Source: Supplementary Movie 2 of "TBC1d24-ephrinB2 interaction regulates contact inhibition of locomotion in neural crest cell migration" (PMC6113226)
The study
The authors work with cranial neural crest cells of Xenopus embryos, a migrating cell population, and test what the membrane ligand ephrinB2 and TBC1d24, a putative GTPase-activating protein for Rab35, do in their migration and cell-cell contacts.

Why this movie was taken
Rab35 is known from mammalian cell lines to regulate E-cadherin recycling. Neural crest explants from stage 20 embryos were plated on fibronectin and filmed live by confocal microscopy, one frame per 2 s. Green: GFP-Rab35. Red: Clip-tagged E-cadherin, labelled before filming with a dye that cannot enter cells, so it marks E-cadherin exposed at the surface during labelling. Columns appear to be green, red and merge; yellow is overlap. Rows, top to bottom: control morpholino (MO); TBC1d24 MO (knockdown); TBC1d24 MO plus wild-type TBC1d24; TBC1d24 MO plus TBC1d24-ΔD; TBC1d24 MO plus TBC1d24-ΔF. ΔD and ΔF each lack a different short stretch of the TBC domain. No clock or scale bar is visible in the frames seen.

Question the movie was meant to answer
Where are Rab35 and surface-labelled E-cadherin in these cells over time, and does their overlap differ between the five conditions?

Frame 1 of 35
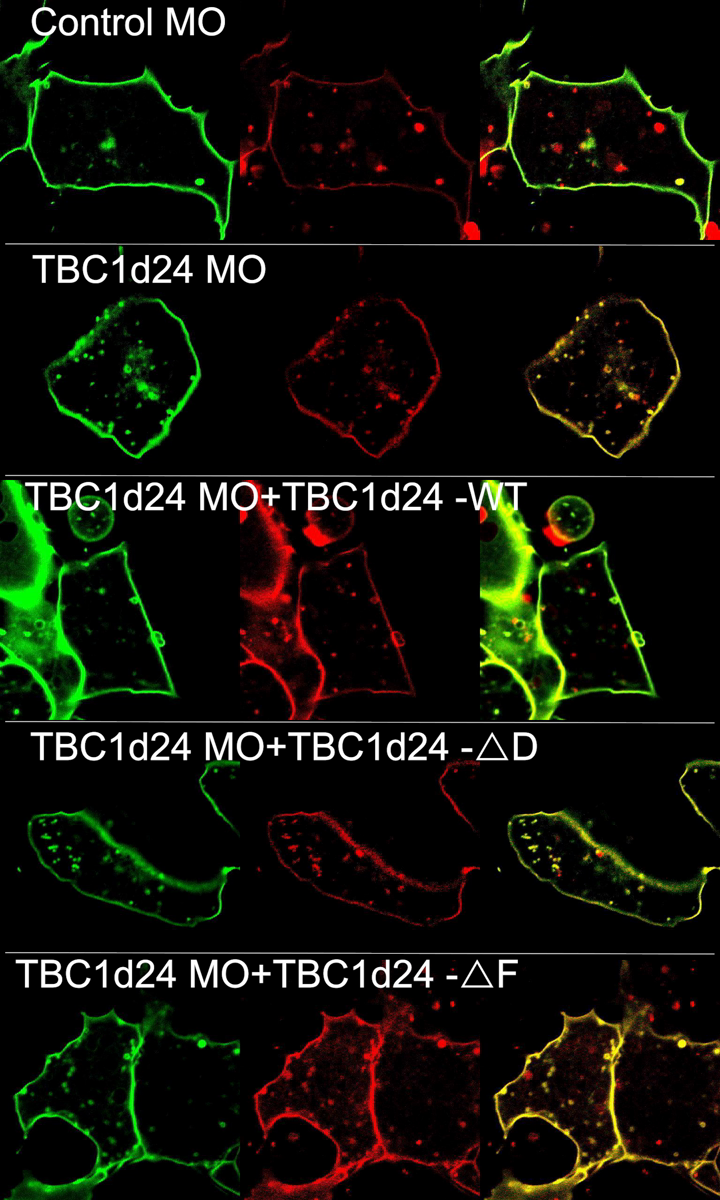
Neural crest cells must hold on to neighbours yet let go to migrate, so they keep adjusting the E-cadherin on their surface by endocytosis, then recycling or degradation. In mammalian lines, Rab35 regulates that recycling: bound to GTP it sits on membranes and recruits effectors, until a GAP triggers GTP hydrolysis and switches it off. If TBC1d24 is such a GAP, losing it should leave Rab35 active for longer on E-cadherin carriers. The experiment tests this by knockdown and by rescue with wild-type or TBC-domain-deleted protein. The dye could not enter cells, so labelled E-cadherin inside them has probably been internalised since labelling.

At the start, Rab35 and E-cadherin share the plasma membrane in every condition, so the informative difference lies in the internal vesicles. In the control cell, many E-cadherin puncta lack obvious Rab35, which gathers in a central cluster that partly overlaps E-cadherin, and a few vesicles near the margin carry both. In the knockdown cell, most puncta and the central compartment carry both. Wild-type TBC1d24 largely restores separation in the spread cell, while many vesicles in the ΔD and ΔF cells still carry both proteins, suggesting that both deleted stretches are needed. Expression varies and each condition shows only a few cells, so this remains provisional; one frame cannot show recycling.

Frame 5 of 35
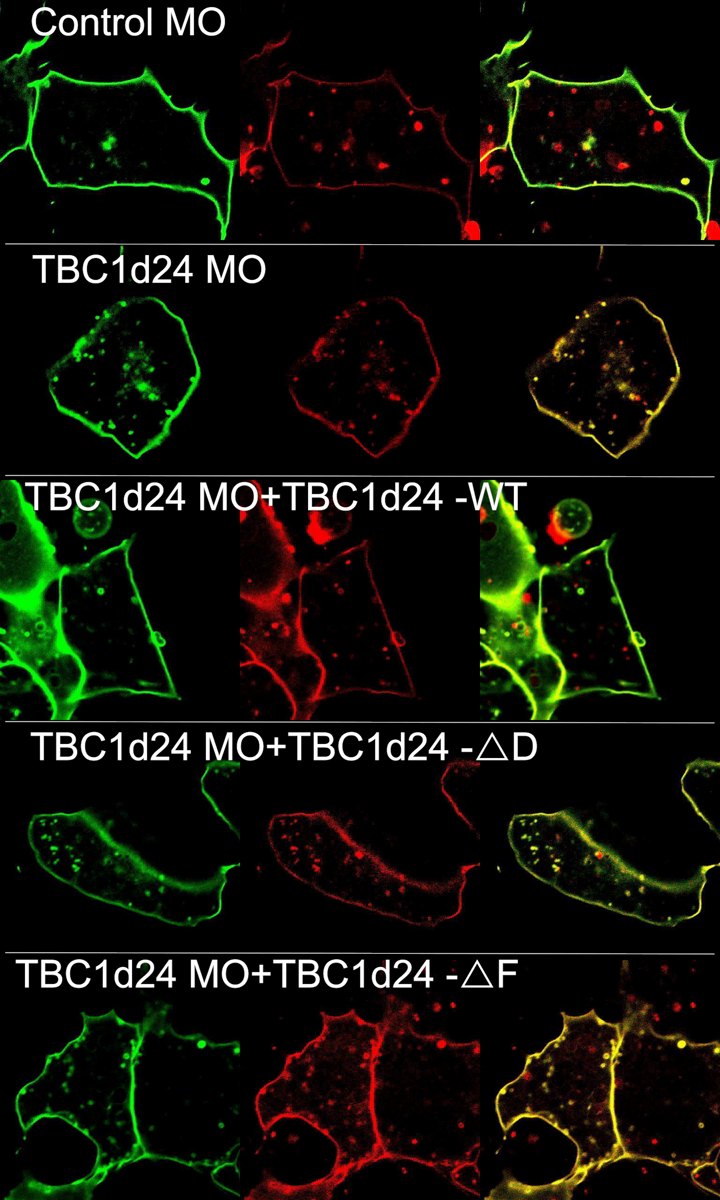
Over about six seconds, the cells rearrange individual carriers without visibly changing how Rab35 and E-cadherin are partitioned. Cell outlines and the contact between the ΔF cells barely move, while small vesicles shift position, as expected if trafficking is much faster than cell spreading or junction remodelling.

In the knockdown cell, puncta near one margin and in the central compartment rearrange but many still carry both proteins. The ΔD and ΔF cells likewise keep many shared vesicles, so the overlap is not just a chance crossing of two carriers in a single frame. Prolonged Rab35 activity on E-cadherin endosomes could explain this, though GFP-Rab35 does not report GTP state.

Control E-cadherin puncta remain mostly poor in Rab35. In the spread wild-type-rescue cell, one Rab35-rich vesicle becomes clearly ring-shaped, and its rim carries E-cadherin in nearly the same proportion to Rab35 as the plasma membrane does. It might therefore be made of membrane recently taken in from the surface, before the two proteins are sorted apart, whereas the cell's other E-cadherin puncta are mostly Rab35-poor. Separation is thus substantial but not absolute. No carrier can be followed through fusion with the surface, so recycling remains undemonstrated.

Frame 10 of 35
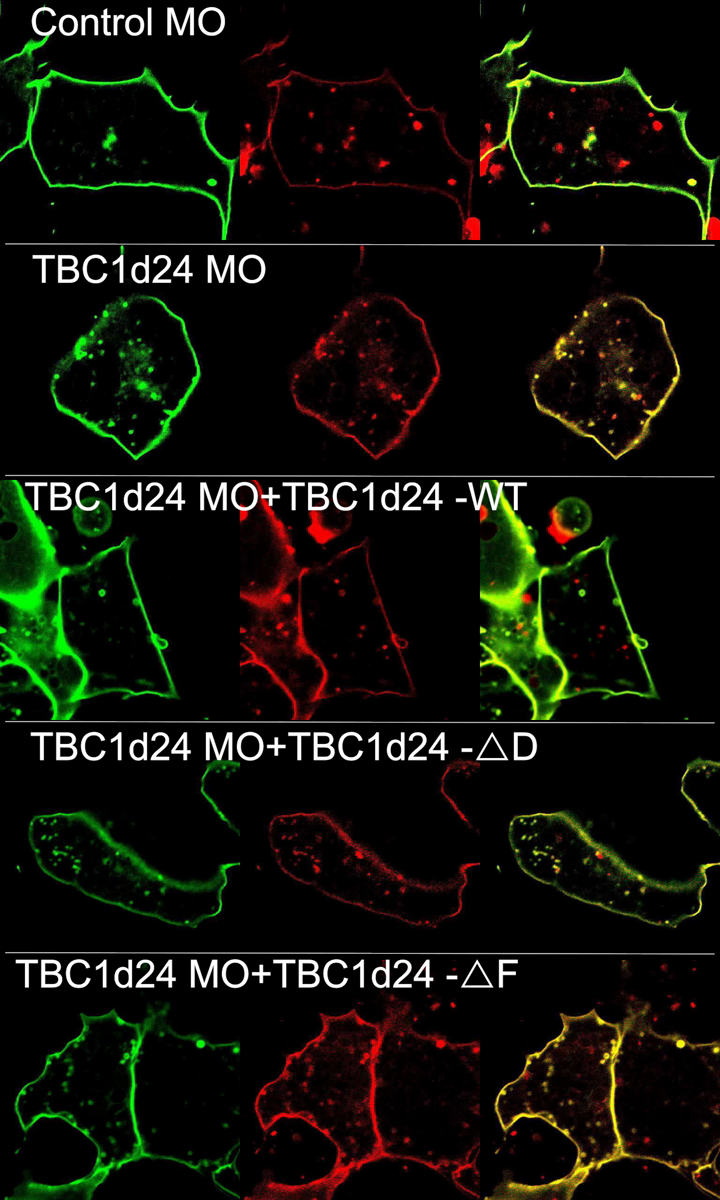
The cells keep E-cadherin in long-lived internal compartments, and the amount of Rab35 on them still differs by condition after about eight more seconds. In the knockdown cell, the cluster beside one margin draws together into a hooked, partly ring-like group that keeps both proteins, while the margin itself begins to pull inward. The central compartment also stays double-labelled. E-cadherin signal rises throughout this cell, at the plasma membrane as well as in diffuse haze, while Rab35 signal hardly changes, so this is more likely an imaging change than new uptake.

In the ΔD cell, several double-labelled spots near the blunt end merge into one compact body within about two seconds, and this then stretches into a short bar. The bar could be a tubular endosome, from which cargo is often recycled in other cells, or several vesicles lying side by side.

The control cell is nearly static: most E-cadherin puncta remain poor in Rab35, but one vesicle near the margin carries both throughout and the central Rab35 cluster partly overlaps E-cadherin. The rescue cell's Rab35 ring persists, supporting a real endosome. Knockdown therefore probably increases a normal association rather than creating a new one.

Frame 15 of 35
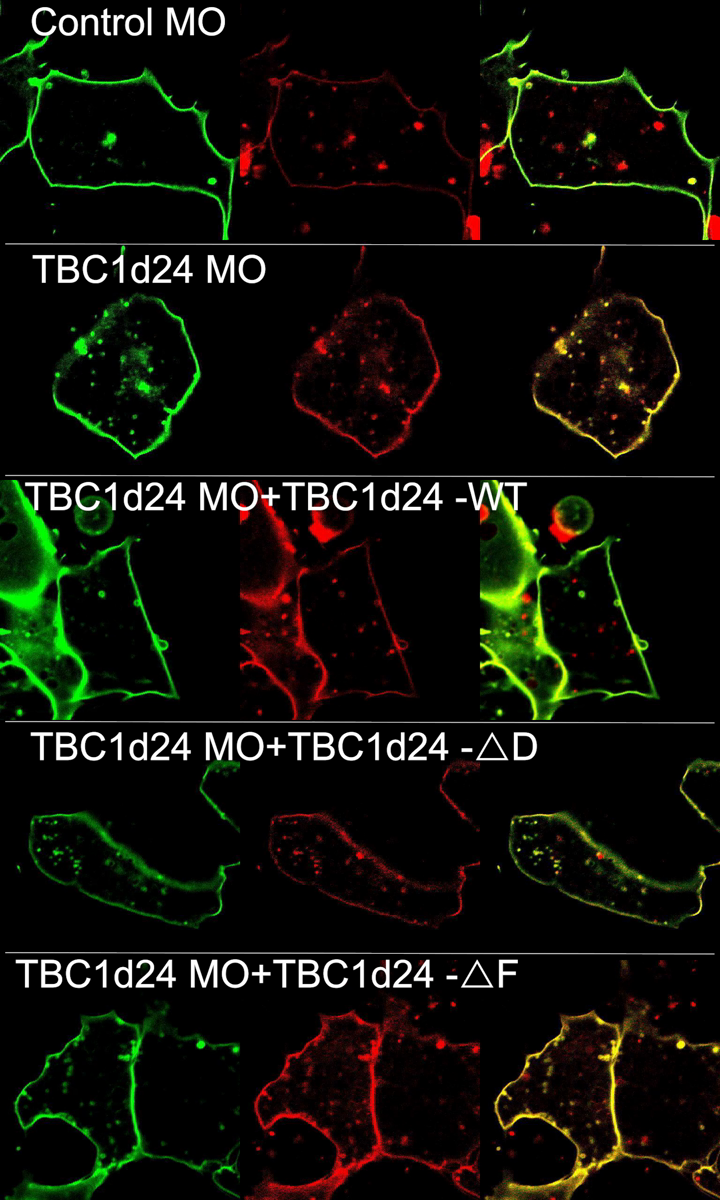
Over about eight seconds, the cells cluster and reshape their endosomes while the partitioning of Rab35 and E-cadherin stays much the same. In the control, the lobed central Rab35 cluster draws into one compact body, while most E-cadherin puncta remain poor in Rab35. The knockdown cell condenses part of its central compartment into a brighter body that carries both proteins, and its margin cluster also compacts. Compaction in both cells suggests ordinary endosome clustering, probably along microtubules, though focal drift could contribute.

In the ΔD cell, the bar becomes shorter and lumpier but persists, so it is a lasting group rather than a carrier smeared during the scan; close-packed vesicles or a short branched tubule remain possible. One large E-cadherin vesicle there stays poor in Rab35, showing that sharing is not universal.

In the ΔF cells, two double-labelled vesicles beside the contact join end to end as a short bar pointing at it; no fusion with the junction is visible. At the pointed outer end of one ΔF cell, a double-labelled spur starts to grow inward from the plasma membrane. In the control, the membrane at a corner next to its neighbour begins to round up, carrying both proteins, perhaps as a bleb or ruffle.

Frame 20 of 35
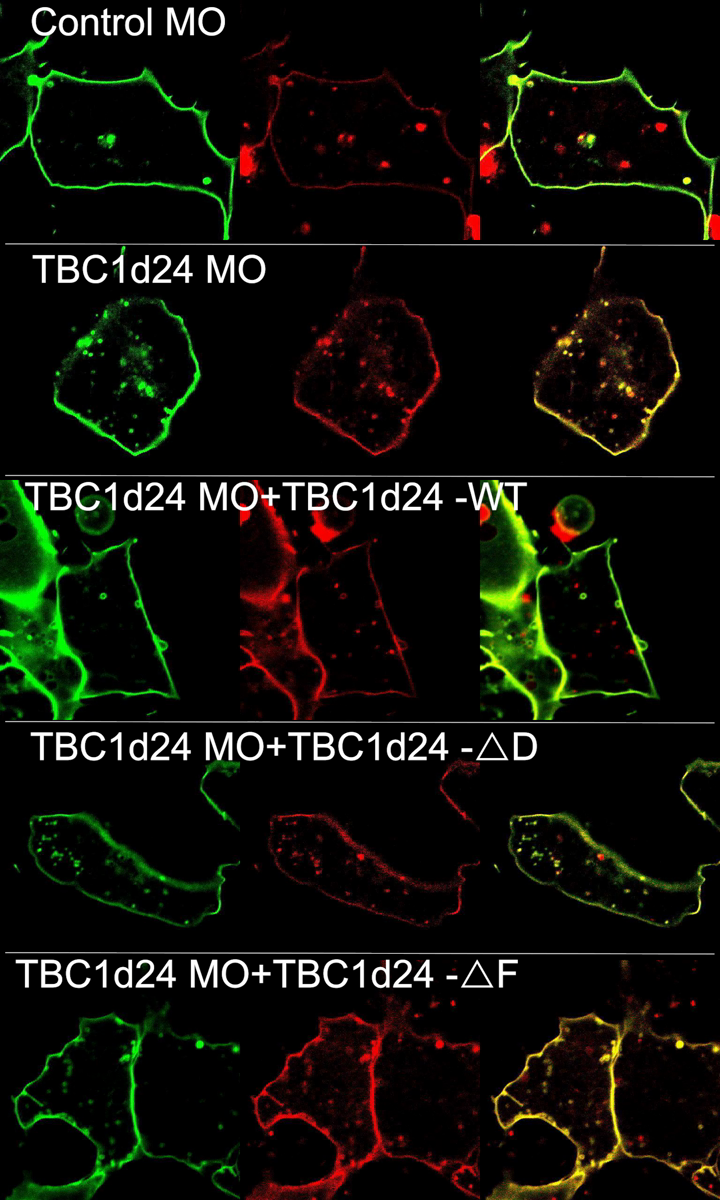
The cells loosen and regroup their endosome clusters again, so the compaction in the last interval was reversible rather than a step towards one merged compartment. In the knockdown cell, the bright central body resolves over several seconds into a short chain of vesicles, and the cluster beside the margin starts to separate too. Most still carry both Rab35 and E-cadherin, so their overlap is not simply an effect of crowding. Motor-driven movement or separation of tethered endosomes could produce this, though a small focus shift could also help resolve them.

Beside the control's central Rab35 body, a hollow vesicle carrying both proteins comes into view; most other E-cadherin puncta remain Rab35-poor. The double-labelled membrane at the control's corner swells into a rounded bulge.

The plasma membrane changes in other cells as well. In one ΔF cell, the spur lengthens steadily from the outer edge across the base of the pointed tip, so it is a growing structure: an ingrowing fold, a membrane tubule, or a thin process lying across the cell. The bar beside the ΔF contact swings round but stays elongated and does not visibly join it. The rescue cell keeps its Rab35 ring, and its free edge next to the neighbouring cell draws in, opening a notch while the contact itself holds.

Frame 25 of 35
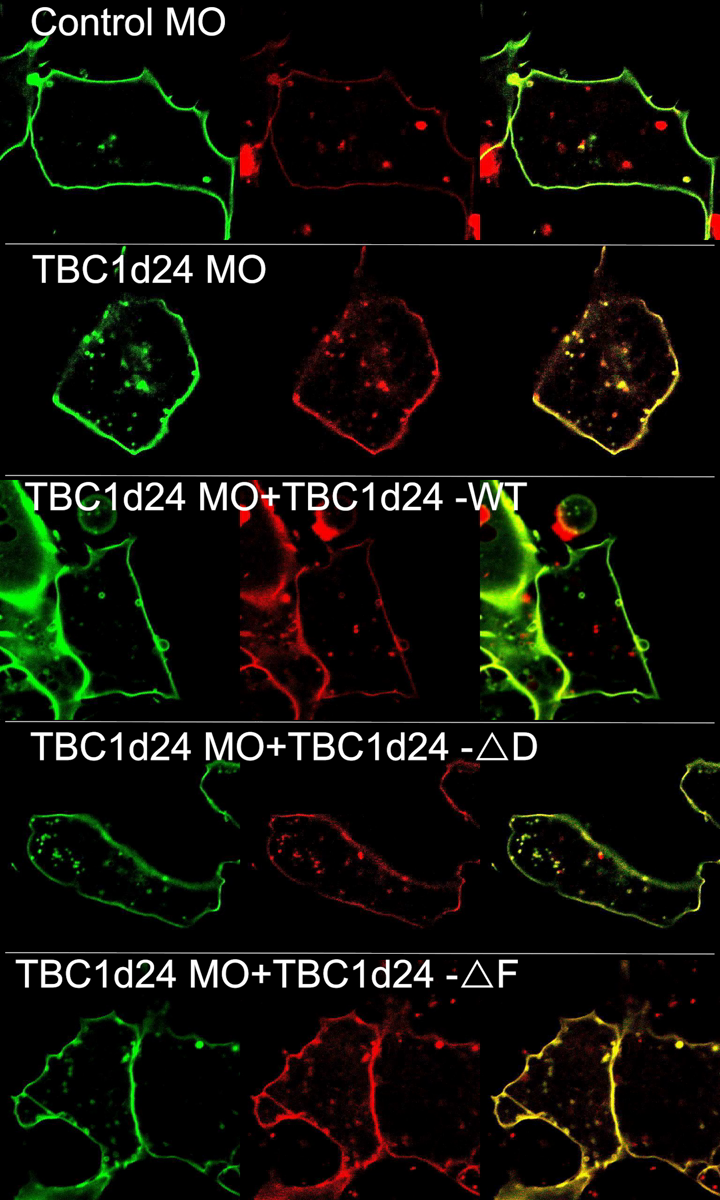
The knockdown cell gathers its central chain of vesicles back into one bright body within about four seconds, and this then holds to the end of the interval. Having condensed, loosened and condensed again, these carriers are probably tethered endosomes pulled together and apart by motors, rather than permanently fused, though focal drift could mimic part of this. Rab35 and E-cadherin stay together through the cycle. At the same time the nearby margin pulls inward again, and the vesicles clustered there spread into a row that keeps both proteins.

The control's central Rab35 body fades by about a quarter, leaving smaller pieces and the hollow vesicle that carries both proteins. Its plasma membrane dims much less, so bleaching explains little; vesicles leaving the focal plane or dispersing would explain it better than loss of Rab35.

The rescue cell keeps its Rab35 ring and mostly Rab35-poor E-cadherin puncta, while ΔD and ΔF cells retain shared vesicles. In the ΔD cell, several of these begin to gather in a curve near the blunt end as the plasma membrane beside them dents inward. In the ΔF cell, the growing double-labelled line reaches the opposite margin and cuts across the whole tip. Growth from one edge and persistence afterwards fit a spreading fold, but do not exclude a tubule or an overlying process. No surface fusion is visible.

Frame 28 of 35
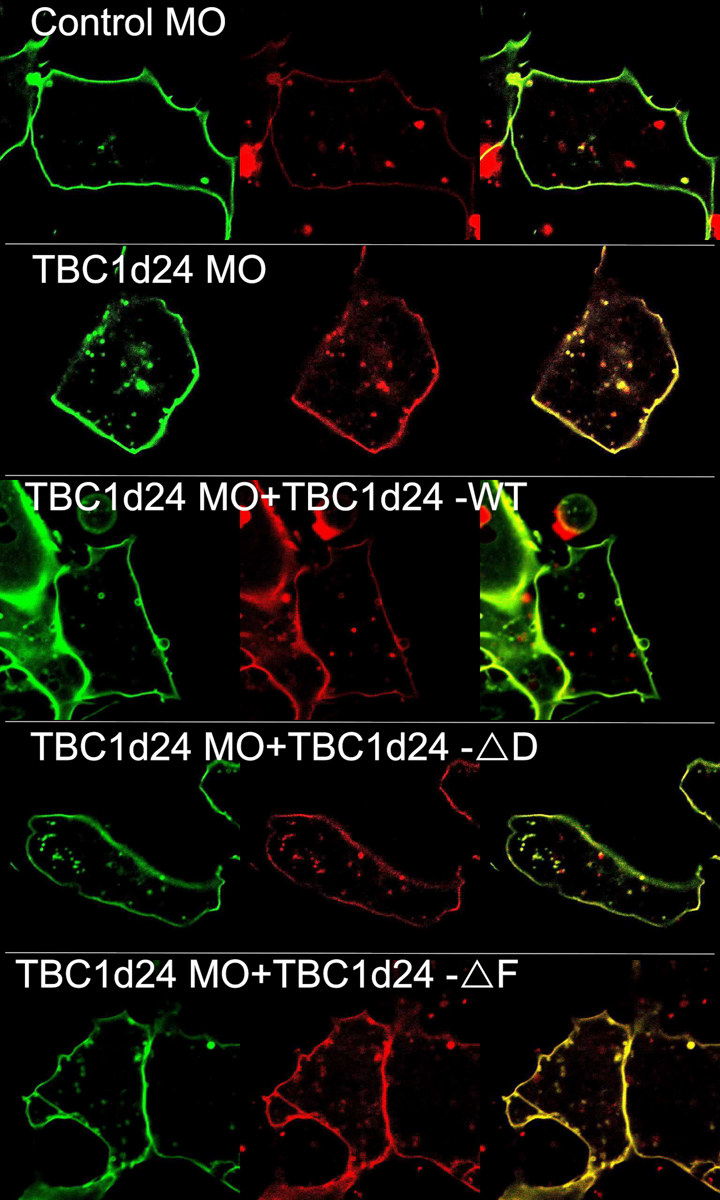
The cells keep moving endosomes over short distances, and the ΔD cell shows this most clearly. Near its blunt end, vesicles carrying both Rab35 and E-cadherin finish lining up within about four seconds into a short, nearly continuous arc, just inside a deepening dent in the plasma membrane. The cortex could be pushing them together as it folds in. Endosomes queued along one curved microtubule could also produce the arc, as could a brief tubule of the kind that sorts cargo for recycling in other cells. The vesicles are too close together to choose. Because both proteins follow the arc, they probably share the same membranes there, while the large E-cadherin vesicle nearby remains mostly Rab35-poor.

The knockdown cell's condensed central body holds its shape and both labels. The control's central Rab35 cluster stays small and dim, without regrouping, and most of its E-cadherin puncta remain Rab35-poor. The rescue cell keeps its Rab35 ring and separate E-cadherin puncta. The ΔF cells shift sideways as a whole, a jump of the field rather than migration, and keep their contact and the line across the tip. The differences between conditions therefore persist, with no visible delivery to the surface.

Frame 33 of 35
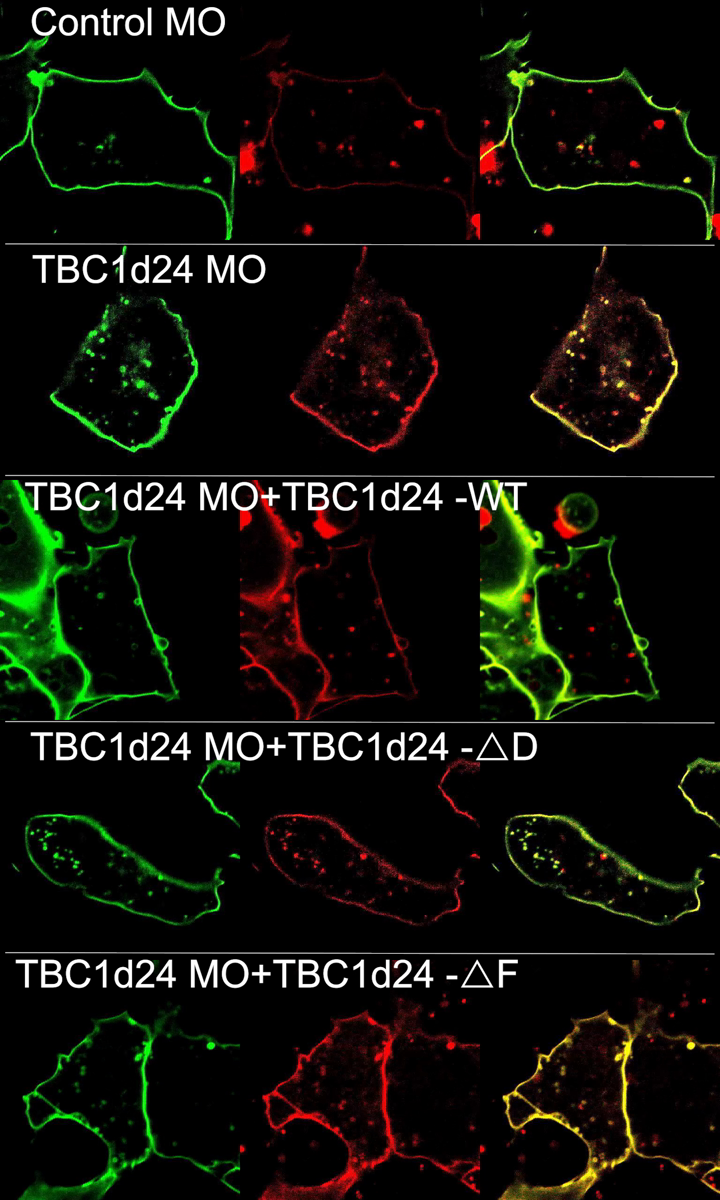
The knockdown cell separates its central endosomes again over about eight seconds. The condensed body first stretches into a chain, then breaks into distinct spots, and the outer one moves away toward the cell margin, still carrying both Rab35 and E-cadherin. This second loosening, with outward travel of one part, supports reversible tethering of separate endosomes, probably pulled by motors, although fission or a focus shift could contribute.

The ΔD cell's arc likewise gives way to separate spots and short pieces, so it was not a stable tubule; queued vesicles now seem more likely, but a tubule that broke up is possible. The dent in the blunt end smooths out within the same few seconds, which suggests that the cortex had helped to crowd the vesicles. A double-labelled spot remains just inside its former site; it could be membrane taken in there, but vesicles were already close by.

The control's central Rab35 signal does not recover: its small pieces, some touching E-cadherin, shift but stay dim, so dispersal or focus cannot be told from some loss of Rab35. The rescue cell's Rab35 ring dims and its hollow centre becomes hard to make out, perhaps by leaving focus, while its E-cadherin puncta remain mostly Rab35-poor. ΔF cells keep shared vesicles beside an unchanged contact.

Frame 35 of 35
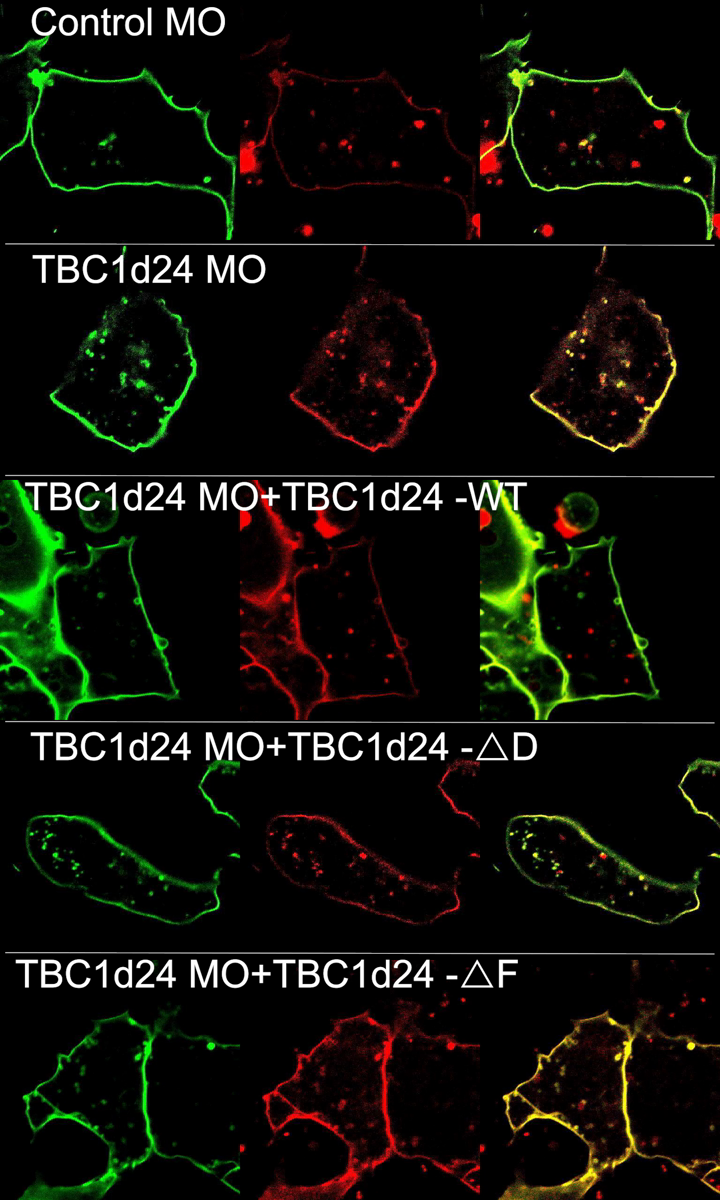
The cells make small endosome movements in these last four seconds, and the partitioning of Rab35 and E-cadherin holds. In the knockdown cell, the outer endosome that split from the central body keeps travelling toward the margin and opens into a small ring-like profile, still carrying both proteins, but it does not reach the surface. This steady outward course is probably motor transport. The control cell draws some of its scattered central Rab35 spots back into a short, elongated cluster that partly overlaps E-cadherin, so its clustering is partly reversible, although focus may contribute. Its other E-cadherin puncta remain mostly Rab35-poor, as do those in the rescue cell, while many vesicles in the ΔD and ΔF cells still carry both proteins.

Over about 54 seconds, then, endosomes rearrange within seconds while their Rab35 content differs persistently by condition. This fits TBC1d24 limiting Rab35 on E-cadherin endosomes through its TBC domain. It may promote GTP hydrolysis by Rab35, as its fly relative does, but mammalian TBC1D24 lacks the usual catalytic arginine and bound ARF6 rather than Rab35 in one study (PMC7015432), so an indirect route is possible. The movie shows neither GTP state nor delivery to the surface, and few cells are shown.

